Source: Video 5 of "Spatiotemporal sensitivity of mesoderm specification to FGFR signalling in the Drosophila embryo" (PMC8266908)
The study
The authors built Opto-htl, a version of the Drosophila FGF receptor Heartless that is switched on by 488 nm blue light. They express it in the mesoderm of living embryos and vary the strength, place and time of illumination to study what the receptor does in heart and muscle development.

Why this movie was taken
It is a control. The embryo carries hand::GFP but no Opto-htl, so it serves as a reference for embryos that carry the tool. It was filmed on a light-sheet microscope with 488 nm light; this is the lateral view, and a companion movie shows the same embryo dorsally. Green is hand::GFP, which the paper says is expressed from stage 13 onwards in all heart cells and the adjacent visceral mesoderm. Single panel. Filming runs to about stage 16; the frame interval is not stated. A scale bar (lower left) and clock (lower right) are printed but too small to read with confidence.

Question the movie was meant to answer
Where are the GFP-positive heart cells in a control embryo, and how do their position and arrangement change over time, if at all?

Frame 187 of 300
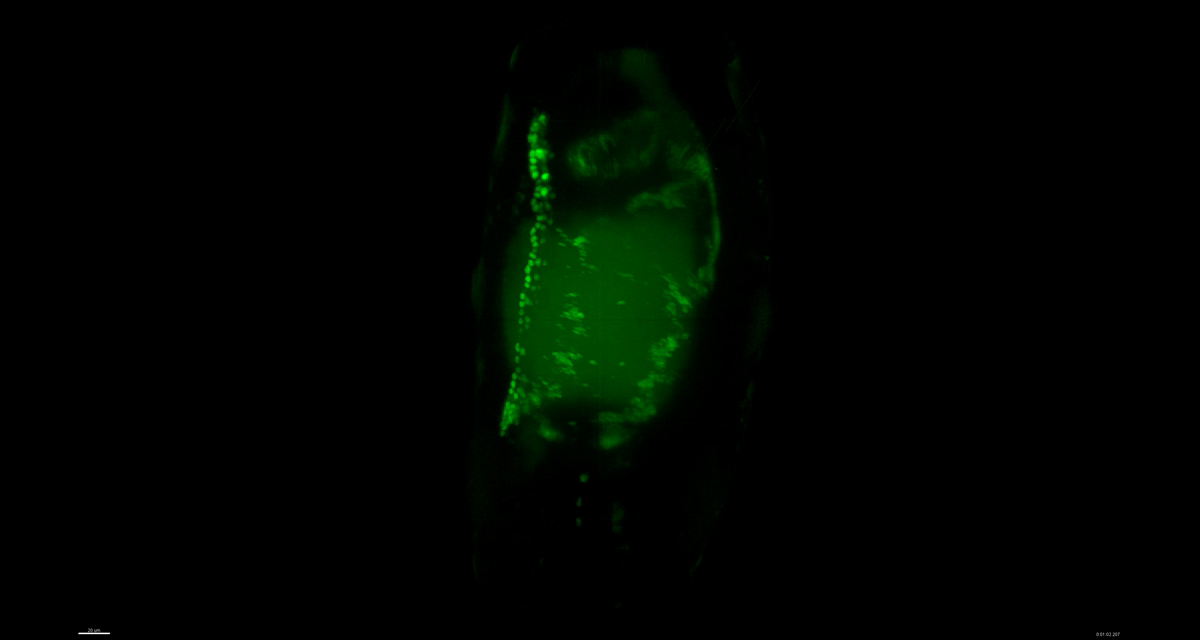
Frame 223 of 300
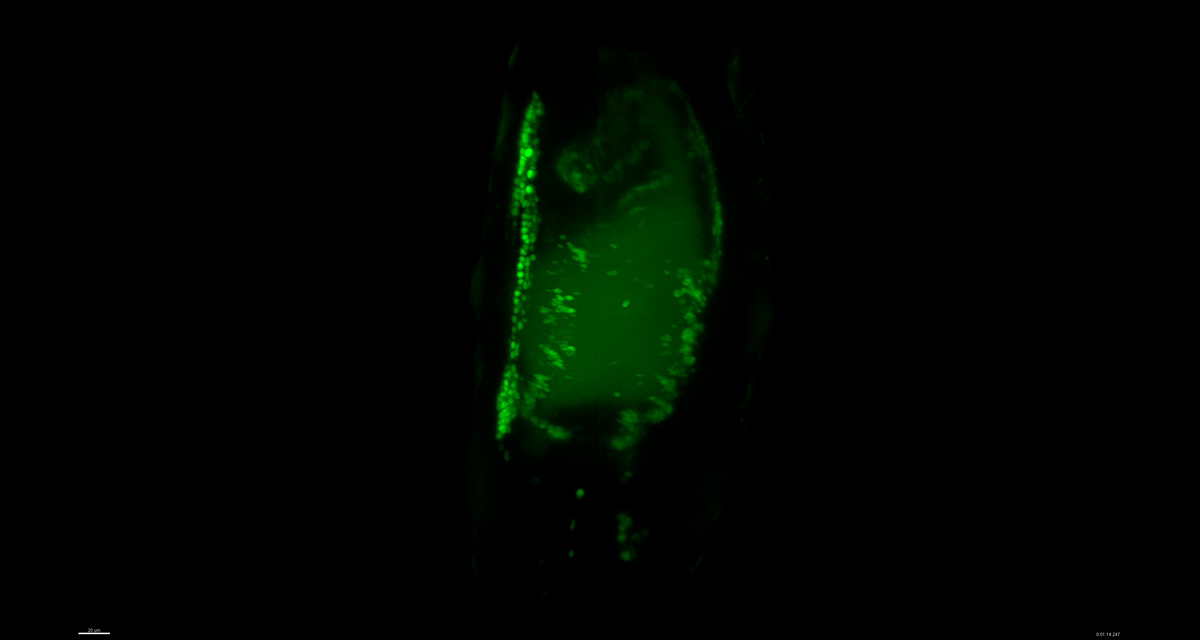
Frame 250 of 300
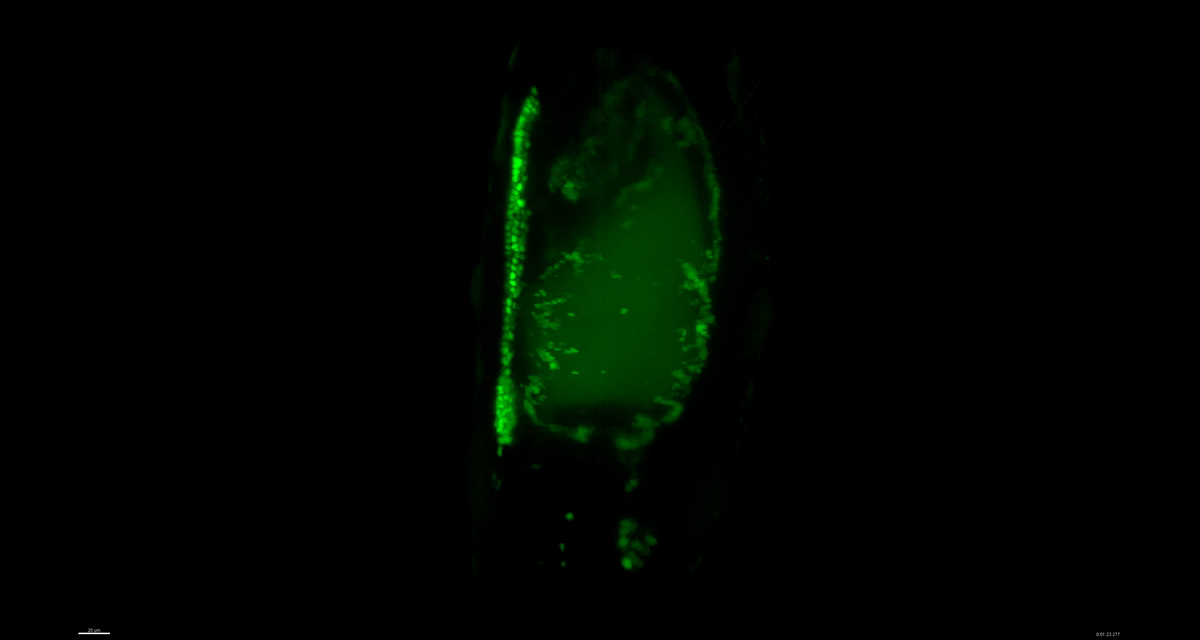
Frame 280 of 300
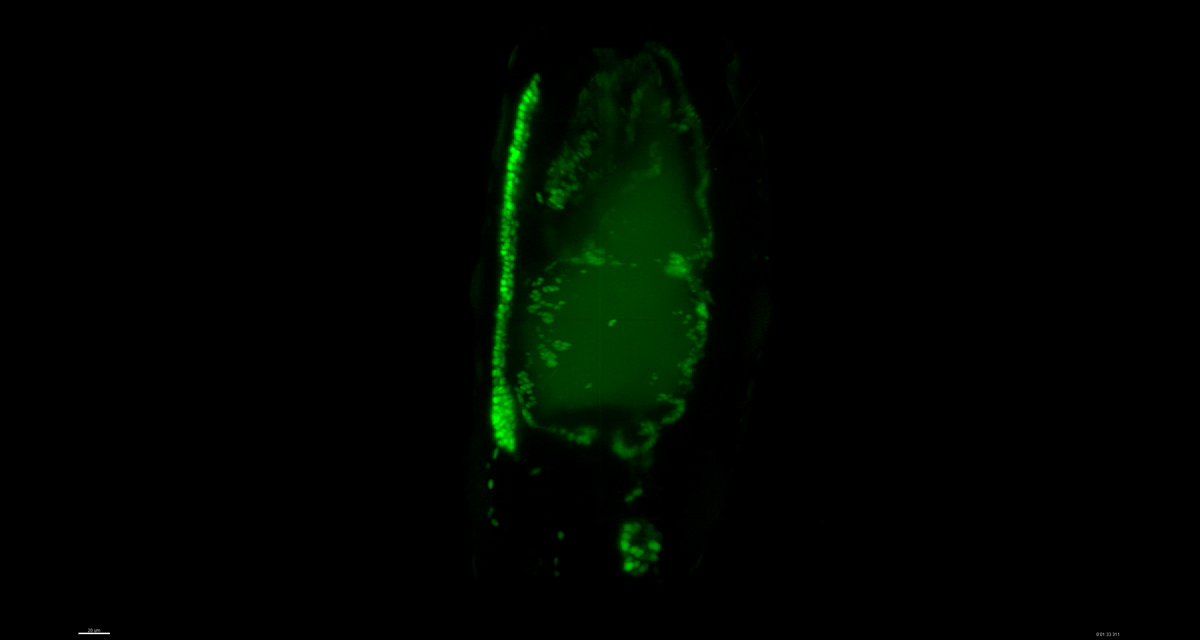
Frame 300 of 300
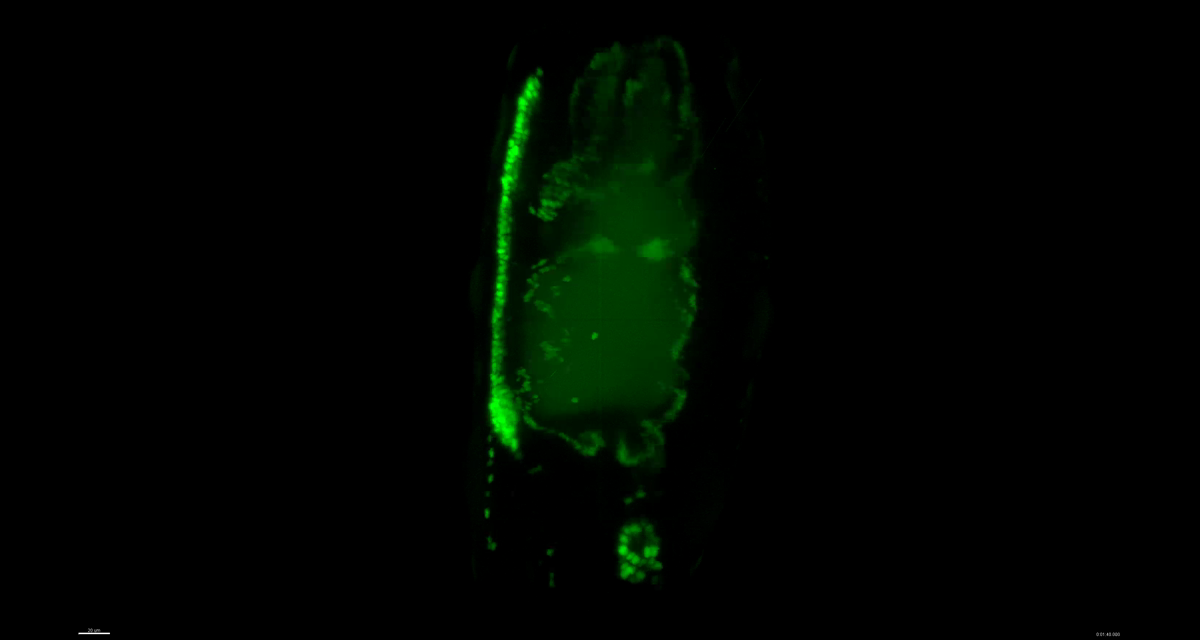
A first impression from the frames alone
Isolated cells over the yolk shift together dorsally and forward while the gut constricts, a possible roll of the midgut wall. Two well separated bright spots, one mid-lobe and one nearer the anterior end, shift by similar amounts toward the dorsal and anterior sides between frames 250 and 300 (roughly 15-20 µm along each axis, using the scale in the notes). Over frames 280-300 the constriction clusters shift slightly the opposite way along the gut, and the dorsal cluster moves ventrally. This is more than simple inward pinching. Established work describes left-right asymmetric morphogenesis of the embryonic anterior midgut involving circular visceral muscle. The inference is that the near gut wall is rolling or being sheared. A slow roll of the whole embryo could explain the dorsal part but less easily the forward part.

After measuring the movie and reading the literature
Two drifting cells may lie outside the gut
Two bright cells that seem to slide forward over a fly embryo's gut as it pinches really do move, but none of 34 other tracks around the same gut lobe moves forward like them, and lone cells beside the gut in the top view do, so the gut is not shown to roll, although depth could not be measured.

Depth could not be measured in these flat projections, the two views of the embryo are not aligned in time, and Fig. 3, which the text cites with this movie, was not opened. The conclusion is limited accordingly.

What is seen: two lone GFP-positive spots shift over the yolk-filled anterior midgut lobe while the middle of the gut constricts. From frame 249 to 297 the mid-lobe spot moves about 16 um dorsally and 13 um forward, the more anterior one about 12 and 15 um, staying about 40 um apart. The constriction clusters converge and spots beside them move backward. The first reader described this correctly.

Does it report the gut wall? Of 36 tracks in the same lobe band, 2 move forward faster than 0.6 px per step: these two spots. The other 34 move backward or hardly at all along the body axis. The contrast is less clean than it sounds. Most of the 34 lie at the rims, where a rolling tube would move mainly in depth. Only 3 lie over the middle, near the anterior end, and none moves forward. Twenty-two of 34 drift somewhat dorsally, so the dorsal part is partly shared. Two tracks at the gut tip and the yolk front do advance. The timing counts against a link with the constriction for the anterior spot, which was already drifting over frames 201-249. A rigid embryo shift is unlikely, since the garland ring, lymph gland and anterior wall move by only a few pixels.

The companion dorsal movie of the same embryo offers a simpler reading. Four of four lone cells followed beside the gut drift forward by 20-29 um over 26 steps. The foremost left-right pair is 7-25 um clear of the gut for frames 42-60, though the left cell meets its edge by frame 66. From the side such cells would overlie the yolk. Position fits the mid-lobe spot roughly. Against this, the anterior spot has no clear partner, speeds differ, the garland ring moves much farther in the dorsal movie than in the lateral one, and left and right gut-wall boxes moved unequally. I put the outside position at about 60% for the mid-lobe spot and 45% for the other, and gut roll or shear at about 20%.

Nearest opened work is the light-sheet study of midgut constriction; the passages read do not mention such cells. What remains is a small observation in one embryo. Cell identity, crawling versus passive carriage, and any link to left-right asymmetry are untested.

Verdict: the motion is real, gut-wall roll is not supported, and overlap in projection is the likeliest source of that reading. A stack with depth would decide.

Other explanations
1. Near gut wall rolls or shears (first reader): about 20%. For: A and B keep their spacing, 22 of 34 lobe tracks drift somewhat dorsally, the gut tip moves forward, the ventral outline retreats dorsally by about 9-16 px from frame 249 to 297, and gut asymmetry follows in the dorsal view. Against: 0 of 34 tracks in the band move forward like them, and B starts before the constriction. Most of those tracks are at the rims, where a roll would show mainly as depth, so a shear confined to the near face is not excluded.
2. Gut-muscle cells or nuclei moving on the gut: about 15%. For: longitudinal precursors spread dorsoventrally on the gut (PMC10508689). Against: they are evenly dispersed by stage 15 and are syncytia of several nuclei; the hand gut enhancer is described for circular muscle.
3. Roll or drift of the whole embryo: about 5%. Against: garland, lymph gland and anterior wall do not share the shift. Outer surface landmarks could not be measured reliably.
4. Noise or tracking error: under 2%. A peaks at 126-175 (125 at lowest) over a background of 59-72.

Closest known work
Nearest opened: PMC9275821 (passages), light-sheet imaging of midgut constriction with Hand-driven markers. Same: organ, stage and gut-muscle nuclei; muscle and endoderm move together and tissue converges and extends near folds. Differs: the passages read do not describe lone cells outside the gut. What is left as new is only the forward drift of 4 lone lateral cells and of A and B, in one embryo.
PMC8126412 (passages) and PMC10112927 (passages): left-right behaviour of anterior-midgut muscle nuclei (distance from midline, tilt); not a forward slide. PMC8126412 notes that some labelled nuclei lay outside the visceral muscle and were removed by hand, with a different marker.
PMC10508689 (passages): longitudinal gut-muscle migration, rival 2.
PMC1891290 (passages): hand reporter in heart, pericardial and lymph gland cells, garland cells and circular gut muscle; lone lateral cells not described in the passages read.
PMC8883574 and PMC5825839: search openings only, leads on pericardial cells.

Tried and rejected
Cross-correlation of embryo-edge boxes gave contradictory shifts; they are nearly featureless along their length or include gut wall. The dorsal gut edge and the yolk front before frame 261 were unreliable; the ventral outline and the later yolk front were kept. Left and right gut-wall boxes in the dorsal view moved unequally before frame 60 (right upper -10,-22 px; left upper +2,+6). Such left-right inequality would be expected of an asymmetric gut and goes against my reading, but the boxes may include heart or outside cells and the views are not time-aligned, so it is unresolved. Which side faces the lens was not decided, because a mirrored display is not excluded.

